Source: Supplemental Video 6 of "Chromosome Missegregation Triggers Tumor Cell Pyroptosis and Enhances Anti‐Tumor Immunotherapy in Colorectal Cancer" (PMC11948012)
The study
The authors change the level of the transcription factor YY2 in cultured colorectal cancer cells and in mouse tumours, and study chromosome segregation, cell fate and the immune response.

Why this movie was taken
It shows human HCT116 colorectal cancer cells in which YY2 was knocked out by CRISPR/Cas9 (HCT116 YY2KO). A separate movie, Video 5, shows wild-type cells for comparison. DNA is stained with the live dye Hoechst 33342, shown here in green (presumably a display colour). Single panel, inverted widefield fluorescence microscope, 37 °C, 5% CO2. Images were taken every 5 min; this clip has 10 frames, and the printed clock runs from 00:00 to 00:45, read as hours:minutes. No scale bar is visible in the frames supplied; the field is 400 by 400 pixels.

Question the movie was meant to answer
How does the DNA of a cell without YY2 change in shape and position over time, and with what timing?

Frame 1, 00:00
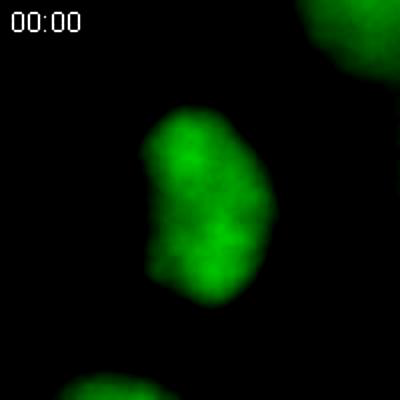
The system is the genome of a human colorectal cancer cell, HCT116, that can no longer make the transcription factor YY2. Hoechst binds DNA, so only chromatin is visible; spindle microtubules, kinetochores, nuclear envelope and cell border must be inferred. In a normal division, condensin compacts the replicated chromosomes, the envelope breaks down, and microtubules capture kinetochores and gather the chromosomes into a metaphase plate. Unattached kinetochores keep the spindle assembly checkpoint active, restraining APC/C; once all are attached, separase cuts cohesin and the sister chromatids part. HCT116 cells are near-diploid and, in other work, segregate chromosomes fairly faithfully, so they suit a test of whether losing YY2 alters the timing or accuracy of these steps.

At 00:00 the central cell holds its DNA in one kidney-shaped mass, with dense patches toward both ends, paler chromatin between, and a shallow indentation along one flank. No plate or separated sister sets are visible, so anaphase has not begun. The uneven chromatin suits late G2 or prophase, when condensation is starting, but an irregular interphase nucleus or a loosely gathered prometaphase mass would look similar in this blurred widefield view. The indentation could mark where a centrosome sits, though this is a guess. The partly visible neighbours have smoother chromatin and are probably in interphase.

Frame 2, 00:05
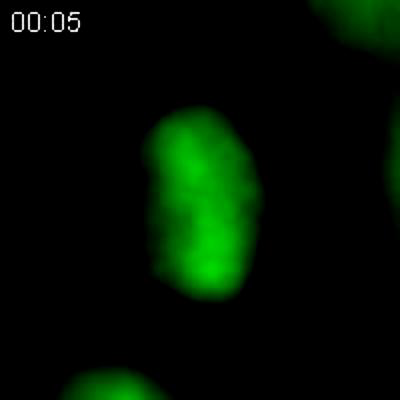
The chromosomes are probably starting to gather toward a common plane, as in prometaphase. Over five minutes the DNA mass narrows across its short axis while keeping nearly the same length, and the two dense patches now join into a brighter, slightly bent band running lengthwise, with paler chromatin on both flanks. If this band is an early metaphase plate, the spindle poles would lie to either side, one near the former indentation, which has become shallower. Motors such as CENP-E and dynamic kinetochore microtubules drive this gathering in other human cells; neither is visible here.

This makes prometaphase more likely than the late G2 or prophase state I favoured at 00:00. Still, the outline remains broad and smooth, so a condensing nucleus that has rotated or shifted in focus is possible. The sister chromatids have not visibly parted, and one interval cannot show whether YY2 loss alters the pace.

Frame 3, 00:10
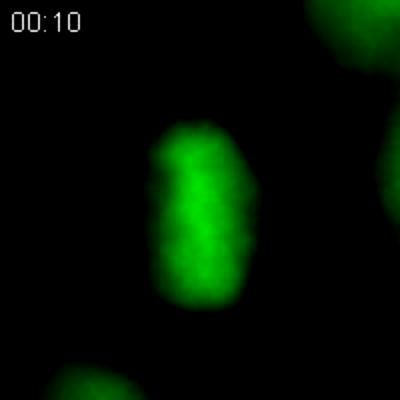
The chromosomes are probably still gathering at the spindle's midplane, and the cell looks closer to metaphase. The bent band has straightened and now runs more evenly along the middle of the DNA mass. Its densest chromatin has moved from near the ends to the centre, while the overall length and width barely change. Chromatin is therefore mainly being redistributed within the mass. Kinetochore microtubules pulling and pushing chromosomes toward the equator would do this, although a plate turning relative to the focal plane could look similar.

The persistence of this band makes an irregular interphase nucleus less likely. Paler chromatin still lies along both flanks; it could be chromosomes not yet aligned or out-of-focus parts of a tilted plate, so I would not call this an alignment defect caused by YY2 loss. The DNA remains one mass with no sister separation, as expected if cohesin is still intact and the checkpoint is perhaps still active.

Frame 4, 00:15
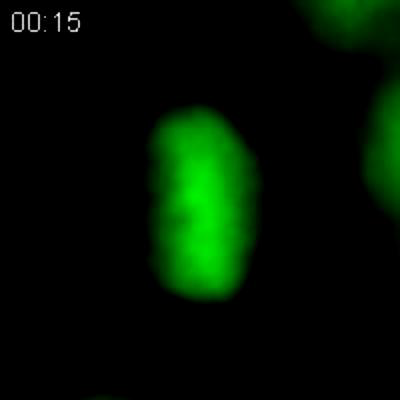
The chromosomes now probably form a metaphase plate seen nearly edge-on, and the cell holds it without starting anaphase. The band is about a third as wide as the whole mass is long, unchanged since 00:10 and similar in proportion to the plate in the paper's wild-type movie. It brightens and becomes more continuous toward one end of the mass, which lengthens only slightly. The total Hoechst signal also rises by about a seventh, so redistribution of chromatin cannot account for all of the brightening; a focus or display change probably contributes.

Paler chromatin persists on both flanks, and a shallow, slightly dimmer notch marks one side of the band, near the former indentation. The flanks could be blur from parts of the plate above and below focus, chromosome arms, or a few chromosomes not yet aligned and still keeping the checkpoint on. Hoechst alone cannot show which, so late prometaphase remains possible. A band lasting about ten minutes is not by itself a delay.

The neighbouring nuclei shift in different directions, so the cells are probably moving independently rather than the whole field drifting.

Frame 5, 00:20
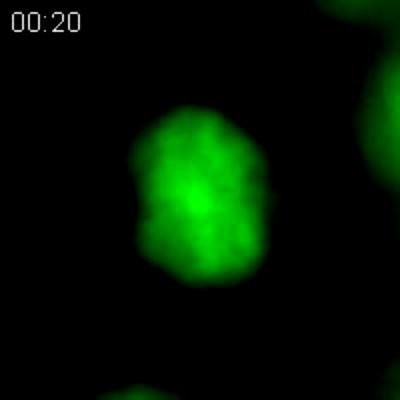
The chromosomes no longer appear as an edge-on plate: the DNA mass has become about a quarter to a third wider along the presumed spindle axis and slightly shorter. Its outline is lobed, and the continuous band has broken into patches around one dense central spot.

Three explanations remain. The spindle may be turning, so that a disc-shaped plate is seen more nearly face-on. This is plausible because control HCT116 cells in the same paper also change from a sharp bar to a rounded mass before their sisters part. Turning alone should dim the centre, however, and here it brightens while the total signal rises by about a fifth, so focus or display has probably changed too. Chromosomes may instead have lost alignment as weak kinetochore attachments were released and remade, which would return the cell to prometaphase. Or anaphase may be starting, with the sisters pulled apart but still overlapping in this view. The direction of widening fits the last, but no DNA-free gap divides two sets, and dense chromatin still occupies the middle, so I would not call anaphase yet. A defect caused by YY2 loss cannot be concluded here.

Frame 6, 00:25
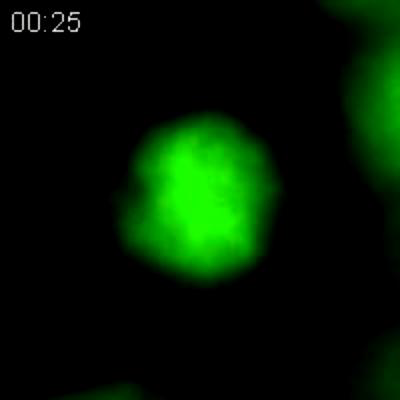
The chromosomes keep spreading along the presumed spindle axis, so the plate is probably still turning toward a face-on view, or anaphase is beginning with the sisters overlapping. The DNA mass widens by a further eighth and shortens by about a twelfth, leaving an almost circular outline; it has not drawn together. The dense spot of 00:20 has grown into a broad, very bright core running obliquely through the mass.

DNA replication is not expected at this stage, so the core more likely reflects chromosomes stacked along the line of sight, with a contribution from focus or display. Saturation hides detail inside it, including any gap between sister sets. A filled middle therefore argues against well-separated sisters but cannot exclude sisters parting along a tilted axis.

Paler chromatin surrounds the core, and one lobe projects beside a deepened notch on the flank indented earlier. The lobe could be chromosomes out of alignment, which would keep the checkpoint active, or a blurred edge of a tilted plate. Control HCT116 cells in the same paper pass through a similarly round stage shortly before anaphase, so this shape does not itself indicate a defect of YY2 loss.

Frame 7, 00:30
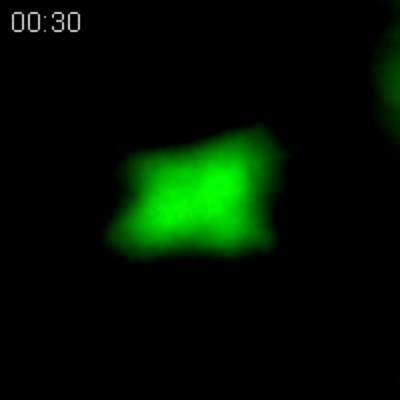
The cell has probably entered anaphase, its sister chromatids visibly beginning to move apart. The dense core has given way to two bright lobes with a slightly paler seam between them, near where the core lay. The whole mass is about a quarter shorter along the former plate and slightly wider along the presumed spindle axis. Its sides facing the presumed poles curve inward, as chromosome sets often do when kinetochores are pulled around a pole, and shallow waists mark both ends of the seam. If so, APC/C has triggered securin loss and separase has cut cohesin. This favours a tilted metaphase plate or early anaphase, rather than prometaphase, for the round mass of 00:25, although chromosomes briefly out of alignment could also have recovered in these five minutes.

Chromatin still joins the lobes. Blurred, overlapping sets or trailing arms would explain this, as would bridges, which cannot be resolved here. The four projecting corners could instead reflect a multipolar spindle. Fainter neighbours suggest a focus or exposure change, which may exaggerate the shrinkage.

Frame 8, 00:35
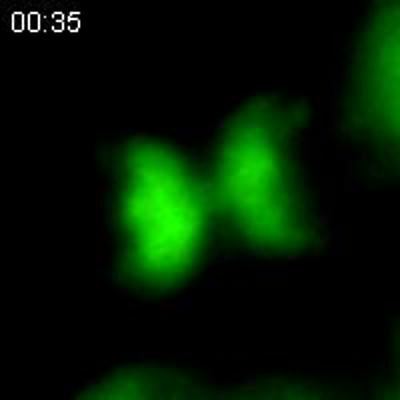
The cell is in anaphase: its sister chromatids have parted into two sets, confirming the onset I thought probable at 00:30. The distance between their centres has grown at least one and a half times, and perhaps more than doubled, in five minutes; the overlap at 00:30 makes the starting distance uncertain. Shortening kinetochore microtubules and sliding midzone microtubules could both drive this, but without visible poles their shares cannot be separated. Each set bulges toward the other and its ends extend poleward, more clearly in one set, as expected if chromosomes are gathered around a pole. Two sets make the multipolar spindle I considered less likely.

Where the sets lie closest, a link remains that is about half as bright as the dimmer set. It could be a bridge or trailing arms that have not yet cleared, but widefield blur from two facing bulges would also fill this gap. Separating sisters in the paper's wild-type and control cells show links of similar relative brightness, so a YY2-related defect is not established. One set is about 1.4 times brighter in total, which tilt or focus could cause, so it does not demonstrate unequal DNA content. The neighbours have brightened again, supporting the earlier suspicion that imaging exaggerated the shrinkage at 00:30.

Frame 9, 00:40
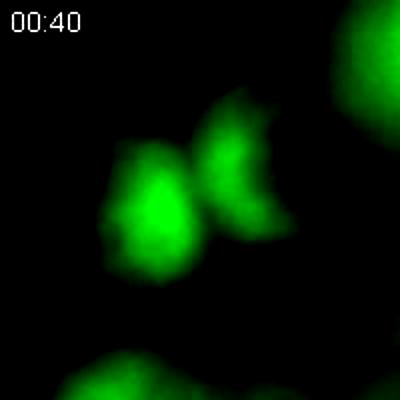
The two chromosome sets have stopped moving apart and now lie closer, their centres roughly a seventh nearer than at 00:35, so the cell is probably in late anaphase or early telophase. Drift of the field cannot explain a change between the sets. The division axis may be tilting out of the image plane, shortening the projected distance, or the daughters may be settling together after the spindle has lengthened, as daughter nuclei do in other cultured cells. Recoil along a chromatin bridge is possible, but no distinct strand is visible: the zone of contact is still only about half as bright as the dimmer set, much as at 00:35, and could be blur from facing surfaces.

One set has become a deeper crescent, still hollowed toward its pole, whereas its sister is broader and rounder with a bright core. Different viewing angles, or early reshaping into a nucleus, would explain this; the bright core gives no sign of general decondensation there. Envelope reassembly and cytokinesis are not visible, and neither unequal segregation nor a YY2-dependent defect is established.

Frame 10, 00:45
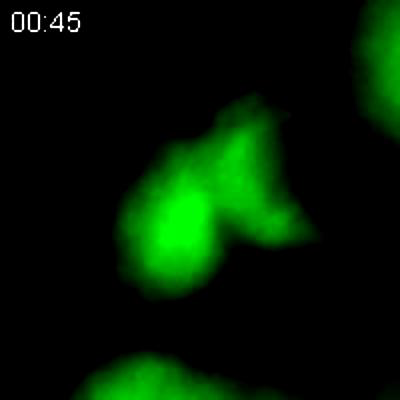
The two daughter chromosome sets have stayed close together, and their chromatin now merges along one side instead of clearing the space between them. The narrow contact at 00:40 has become a broad zone nearly as bright as the dimmer set, while a notch still divides the sets on the other side. Both sets and the neighbours shift the same way, so most of their movement is drift, but drift cannot create this joining.

The sets may be overlapping as the division axis tilts, or daughter nuclei may be pressing together after the spindle disassembles. A wide chromatin bridge would look similar, and Hoechst blur cannot distinguish these. In another study, YY2 knockout raised the frequency of chromosome bridges and micronuclei in HCT116 cells (PMC11234461), so a bridge is plausible. However, daughters in the paper's wild-type and control movies also remain joined by Hoechst signal when those clips end, so persistent contact is not specific to YY2 loss. One set keeps its dense core and the other its poleward arms, so neither has clearly become a smooth interphase nucleus.

Anaphase became visible by 00:30–00:35, but mitotic entry and exit were not captured. This one cell cannot attribute altered timing or missegregation to YY2 loss.

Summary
Dividing cells compact their chromosomes, align them on a spindle and, once kinetochores attach and the checkpoint is satisfied, cut cohesin so that sisters can part. Hoechst shows only the chromatin in this sequence. At 00:00 the YY2-knockout cell held one kidney-shaped, unevenly dense DNA mass, consistent with late G2 to prometaphase; prometaphase is the likeliest, because the mass lost only about a fifth of its area as the band formed. From 00:05 to 00:15 chromatin concentrated into a central band, probably by congression. By 00:10–00:15 this band had the proportions of a metaphase plate in the wild-type movie, although paler chromatin flanked it. The mass then widened along the presumed spindle axis at 00:20 and again at 00:25, becoming nearly round with a bright core. A turning plate, early anaphase in overlap or temporary misalignment could explain this. Two lobes appeared at 00:30, and by 00:35 two sister sets were distinct, with poleward-extended ends and a link about half as bright as the dimmer set. The sets then came about a seventh closer (00:40) and their signals merged along one side (00:45), while one kept its dense core and the other its arms. Overlap in projection, re-settling daughters and incomplete separation all remain possible. Spindle, envelope and cytokinesis were never visible.

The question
The movie answers this partly. In this cell, the DNA changes from one broad mass (00:00) to a plate-like band (00:10–00:15), a round mass with a dense core (00:25), two separated sets (00:35) and closely apposed, partly merged sets (00:45). Anaphase began between 00:20 and 00:35, most likely between 00:25 and 00:30. The single mass therefore lasted about 25 minutes of recording, but total mitotic duration is unknown because entry preceded or blurred into the first frames and exit came after the last.

From a plate-like band to visible separation took about 20 minutes here. In the wild-type movie a plate was clear by about 00:15–00:20 and two sets by 00:45, so that interval was 25–30 minutes. The direction agrees with another study, in which YY2 knockout shortened mean time from envelope breakdown to anaphase from 52.8 to 42.8 min in HCT116 cells (PMC11234461). With one cell each, unmatched starting stages and five-minute sampling, these movies illustrate that difference but cannot establish it. They do not show missegregation.

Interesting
1. The sister sets approached each other after 00:35 and merged in projection. This could reflect a persistent chromatin bridge, spindle disassembly or tilt. YY2 knockout is reported to increase bridges (PMC11234461), but daughters in the wild-type and control movies also end joined by Hoechst signal, so my confidence in a bridge here is low. Confocal z-stacks with H2B and tubulin markers, plus PICH staining for ultrafine bridges, would separate these.

2. A plate-like band spread into a round mass 5–10 minutes before the sisters visibly parted. Control cells in the same paper round up similarly before separation, so a turning plate is my favoured reading, with moderate confidence; anaphase before full alignment under a weakened checkpoint is the interesting alternative. One-minute three-dimensional imaging of kinetochores, MAD2 and a cyclin B1 reporter, in wild-type, knockout and YY2-rescued cells, would test whether the checkpoint was satisfied first.

3. The sisters differed in brightness and shape from 00:35, one giving about 1.4 times the signal of the other at first separation. The difference is clear, but unequal DNA content is uncertain, since tilt or focus would suffice and a control pair differs in brightness too. Integrated DNA intensity in three dimensions and chromosome-specific FISH on both daughters would decide. Low-light H2B imaging should check that excited Hoechst did not itself damage DNA.

